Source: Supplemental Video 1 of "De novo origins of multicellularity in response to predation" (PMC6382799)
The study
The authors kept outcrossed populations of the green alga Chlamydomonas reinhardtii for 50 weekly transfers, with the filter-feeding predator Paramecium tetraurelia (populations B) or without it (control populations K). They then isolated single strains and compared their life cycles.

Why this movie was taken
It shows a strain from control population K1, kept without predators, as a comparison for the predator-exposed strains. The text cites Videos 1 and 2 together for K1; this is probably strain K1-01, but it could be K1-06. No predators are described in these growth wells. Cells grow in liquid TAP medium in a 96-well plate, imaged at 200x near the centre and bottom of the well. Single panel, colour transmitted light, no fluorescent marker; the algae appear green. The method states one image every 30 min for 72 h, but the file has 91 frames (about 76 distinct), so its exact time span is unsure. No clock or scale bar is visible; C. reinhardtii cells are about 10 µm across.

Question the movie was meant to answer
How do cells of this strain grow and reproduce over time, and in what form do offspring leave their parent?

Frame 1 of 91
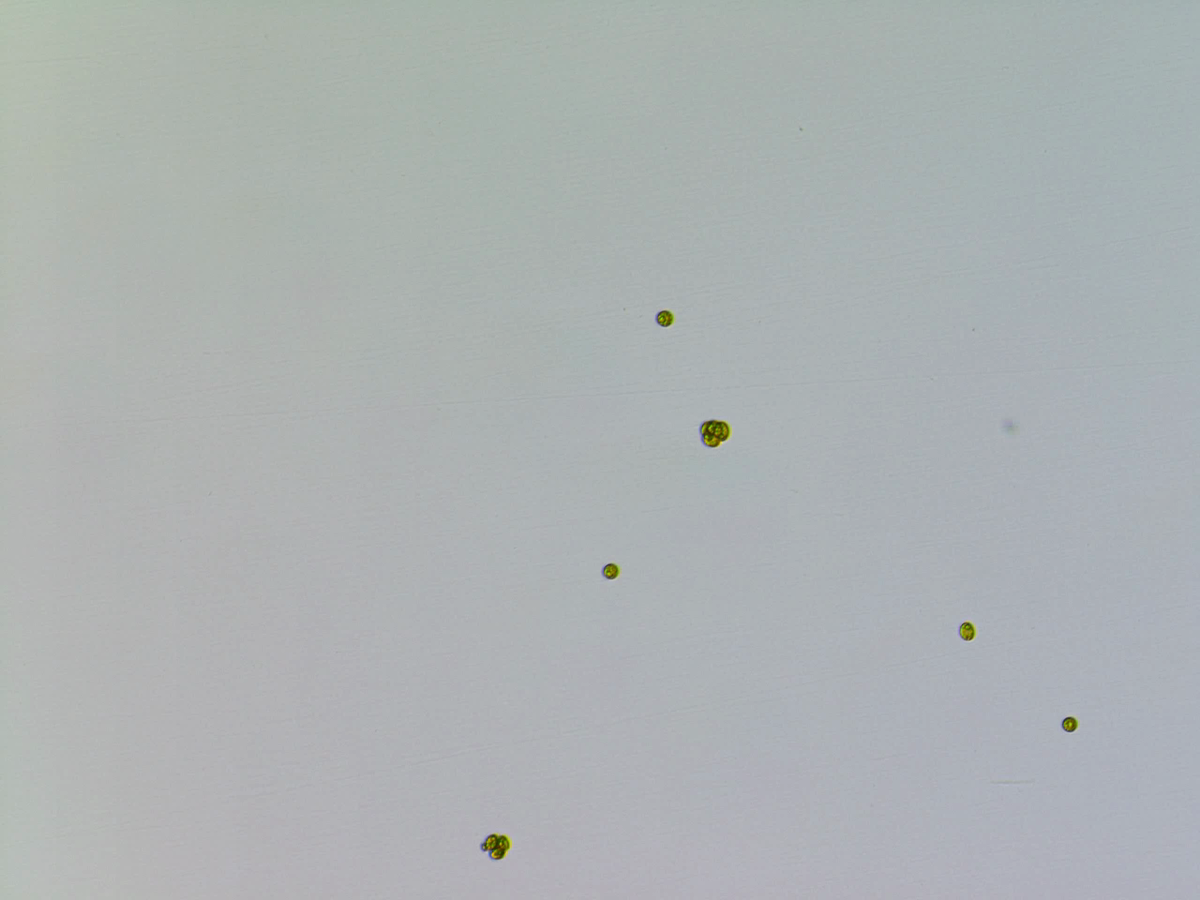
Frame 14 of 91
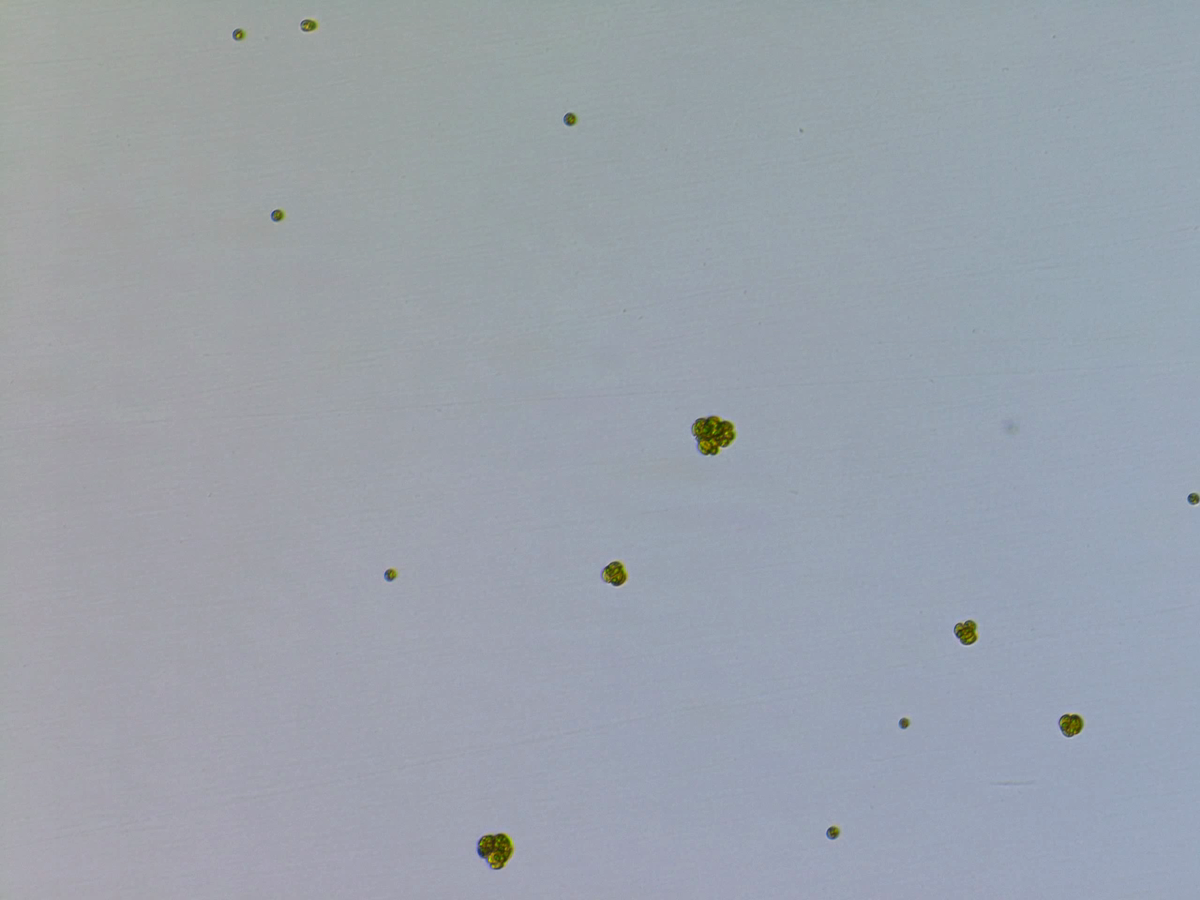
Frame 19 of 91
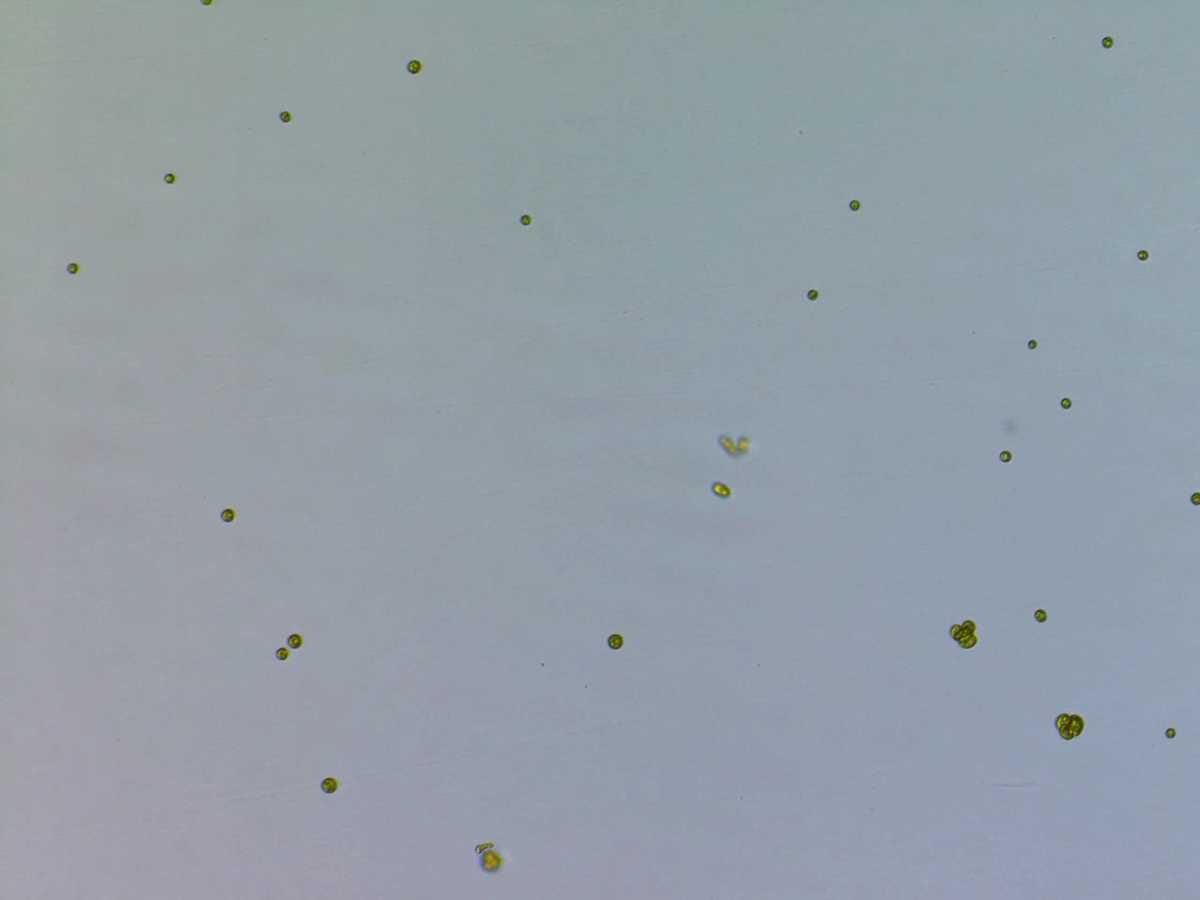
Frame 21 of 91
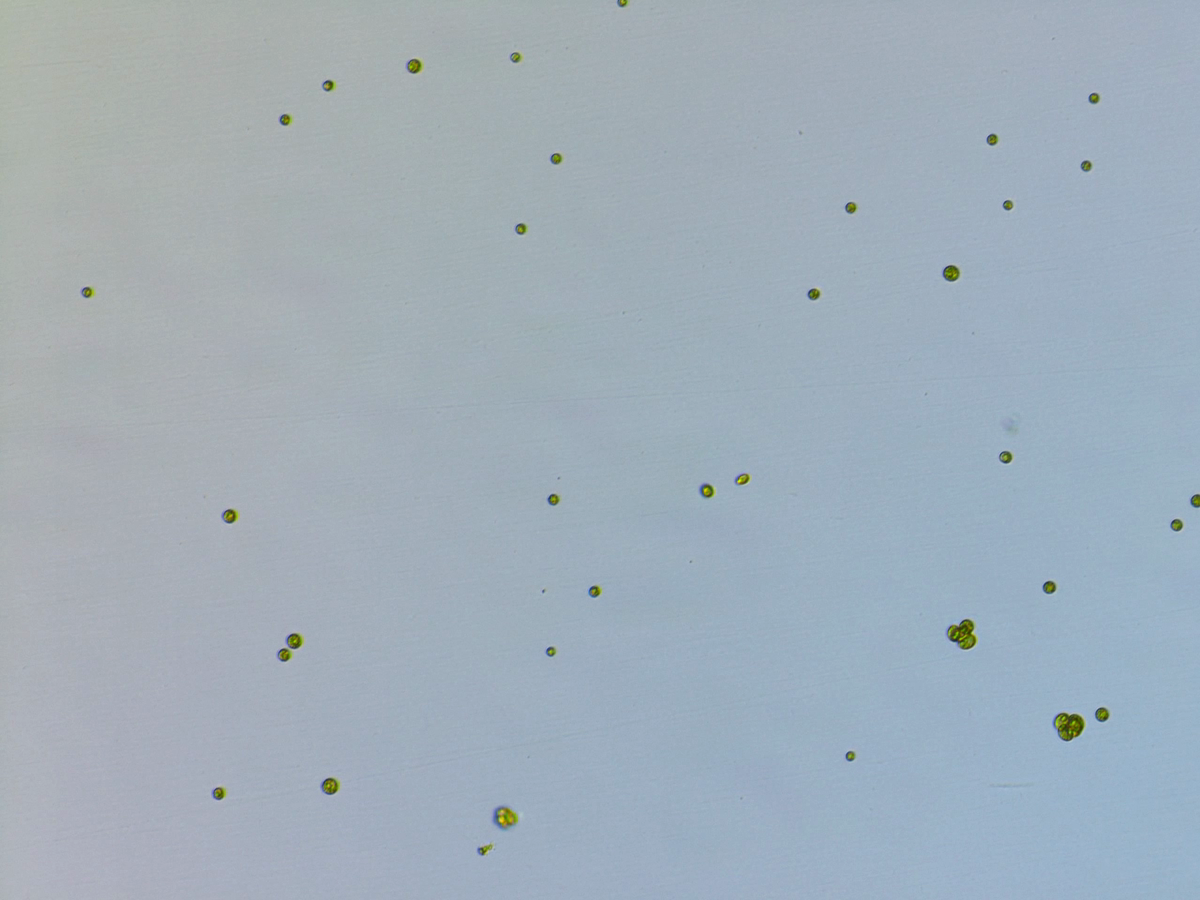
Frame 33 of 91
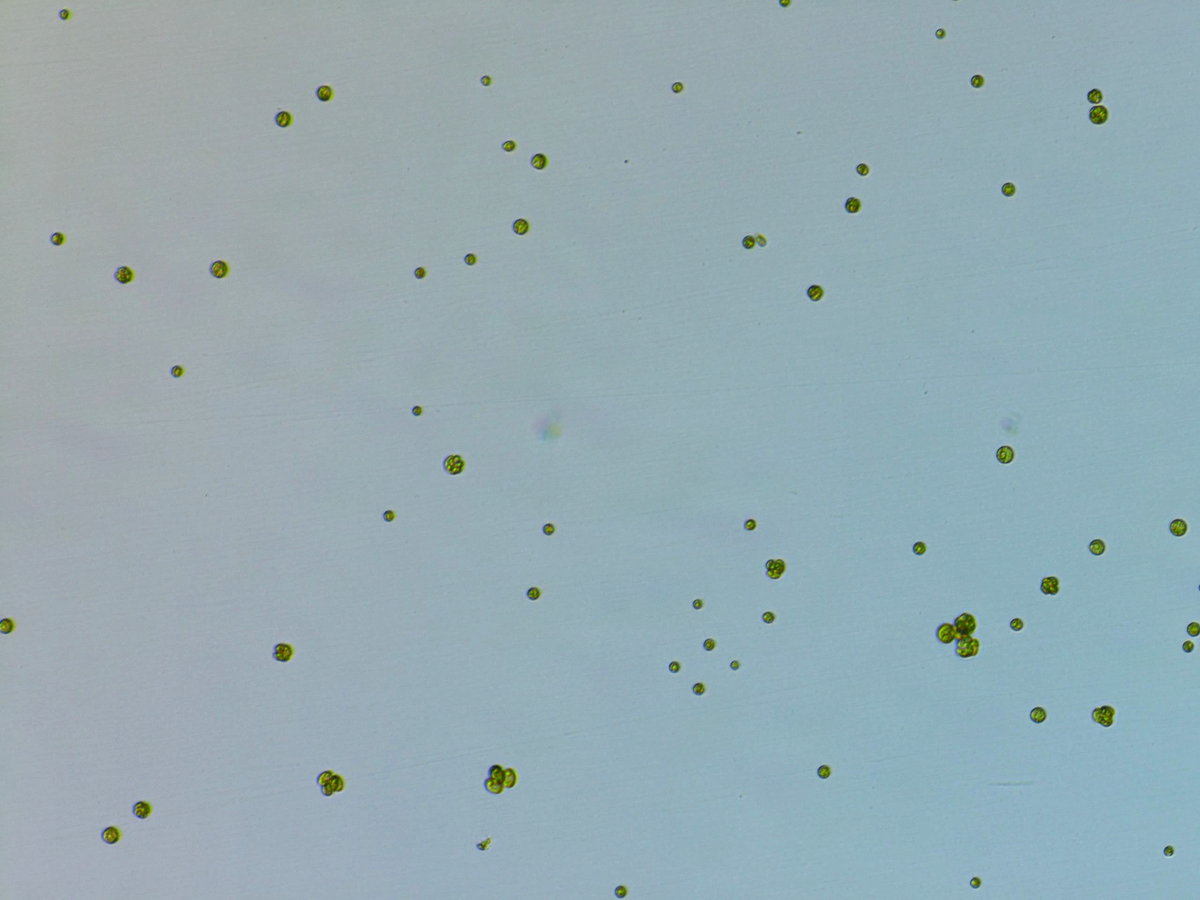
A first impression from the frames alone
Control strain shows a transient group stage: siblings stay attached, grow and divide again, then separate fully. Seen: three founders cleave and their daughters remain together and enlarge. Members of the bottom group, the right-hand trio and the late bottom fragment become lobed while still in contact, and each group later breaks into loose cells. Established: daughters normally hatch soon after fission, and lasting groups imply a retained wall or matrix. Inference: even without predators this strain has a facultative group phase spanning part or all of a second cell cycle, which ends by dissolution and not by budding of propagules. The background does not predict this for a control line, and it could be standing variation on which predation acts.

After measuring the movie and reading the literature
Predator-free control algae start as clinging sibling groups
In one movie of algae kept without predators and classed as single-celled, four of the six cells or groups first on view stayed together, grew and divided again before breaking up, while nearly all later cells that could be followed left soon after dividing.

Chlamydomonas normally divides several times inside its mother's wall, and the daughters then hatch and swim away. The paper presents this control strain as keeping that cycle. The first reader said early siblings instead stay joined, grow and divide again.

The tests that would settle why were not possible: there is no wall or matrix stain, ancestor movie or second field of this strain. The only other K1 movie did not show a second fission in contact in the two broods examined.

Within this well the observation holds. Four of six founding objects show a further fission in contact; two separate after one cleavage. Two of the four are followed from a single cell. The lower right founder has cleaved by frame 11, grows from 475 to 1,076 px by frame 26, is lobed again and is gone at frame 30. In the upper right group, three visible members reach 1,487 px at frame 34, one of them cleaved. The central and bottom groups were already formed at frame 1, so their kinship is inferred. The bottom group bursts at frame 18 but leaves a quartet, which more than doubles in area, divides and bursts at frame 45.

Later cells in the well mostly behave normally. About 50 of 54 displayed tracks vanish within about four frames of a visible cleft, and later tracks end at a median of 388 or 342 px. One later quartet also persists, and drifting groups may have been missed. Retention is thus concentrated in founders, not a regular stage of the cycle. I infer delayed hatching in a biased, non-motile founding sample, perhaps helped by handling. The binding material and cause are untested.

Other strains are mixed. A quartet in Video 3, also classed unicellular, enlarges and divides in contact. Two Video 4 founders hatch promptly. Video 5, the matrix-forming strain, shows lasting clusters.

The paper says the K1 cluster "does not persist after propagules are released", draws it so in Figure 2A, reports one-cell medians in Figure 3 and only single propagules in Figure 4. Its Discussion grants that wild type can form palmelloids. Predator-free lines elsewhere gave groups in 4 of 10 lines, and smaller pre-hatch growth is known. What is left is a modest exception in one well to the paper's description: a new case of a known behaviour. It does not show standing variation on which predators acted.

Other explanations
1. A facultative group phase of K1 at all times (first reader). About 14%. For: row 1 quartet, bottom remnant. Against: about 50 of 54 later tracks leave fast; none in the two Video 2 broods examined. Missing test: many founders and late broods of this strain.
2. Handling or fresh-medium carry-over alone (deflagellation, dilution of secreted hatching enzyme). About 18%, overlapping the best reading. For: mostly early. Against: two Video 4 founders, said to be handled alike, hatch promptly. Missing test: varied handling.
3. Normal pre-hatch growth only. About 3%. PMC2955706 gives an example of 87 versus 69 cubic micrometres, about 25%; too small for a two- to three-fold area gain plus a second fission.
4. Free cells lying in contact. About 3% as the whole cause. Against: two groups followed from single cells. It cannot be ruled out for the two groups already formed at f1, nor for added cells near the bottom group at f37-38.
5. Wrong strain, mislabelled or mixed well. About 2%. Strain identity (K1-01 or K1-06) cannot be checked; the late field lacks the lasting clusters of Video 5.

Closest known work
Nearest: PMC6382799 (source, opened): wild type can form palmelloids, and B2-01 clusters keep growing and dividing in matrix. What is left as new: in the movie cited for unicellular K1, 4 of 6 founding objects divide again in contact and one persists after shedding cells.
PMC8270964 (opened, passages): cell groups arose without rotifers in 4 of 10 isogenic lines and 15 of 112 isolates. Same: predator-free groups. Differs: isolates scored, no brood time-lapse in the passages read.
PMC2955706 (opened, passages): daughters grow inside the mother wall before hatching; first-generation growth was unstable. Differs: small growth, no second fission in place in the passages read.
PMC5790280 (opened, passages): calls the eight K1 isolates unicellular and contrasts plastic palmelloids with obligate colonies.
PMC10179368 (opened, passages): high light put 80-90% of cells of one natural strain into palmelloids.
PMC10250200 (abstract only): several environments induce groups in wild green algae.
PMC5607191, PMC11638089 (search result only): hatching needs FAP265 and matrix metalloproteinases.

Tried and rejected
Exact frame repeats as the cause: rejected. Chance contact as the whole cause: rejected for the two founders followed from single cells, not for the two groups present at f1. Ordinary pre-hatch growth: rejected on size. A stage shared by all broods: rejected by the later cohort and by two founders that separated after one cleavage. Lasting multicellular propagules: not seen; the f46 clump was gone by f47. My earlier statement that the upper right group sheds a cell at f26 is withdrawn as unclear. Absolute hours not claimed: the stated interval is 30 min but the file has 91 frames. The call budget is spent, so no further movies or figures could be opened.

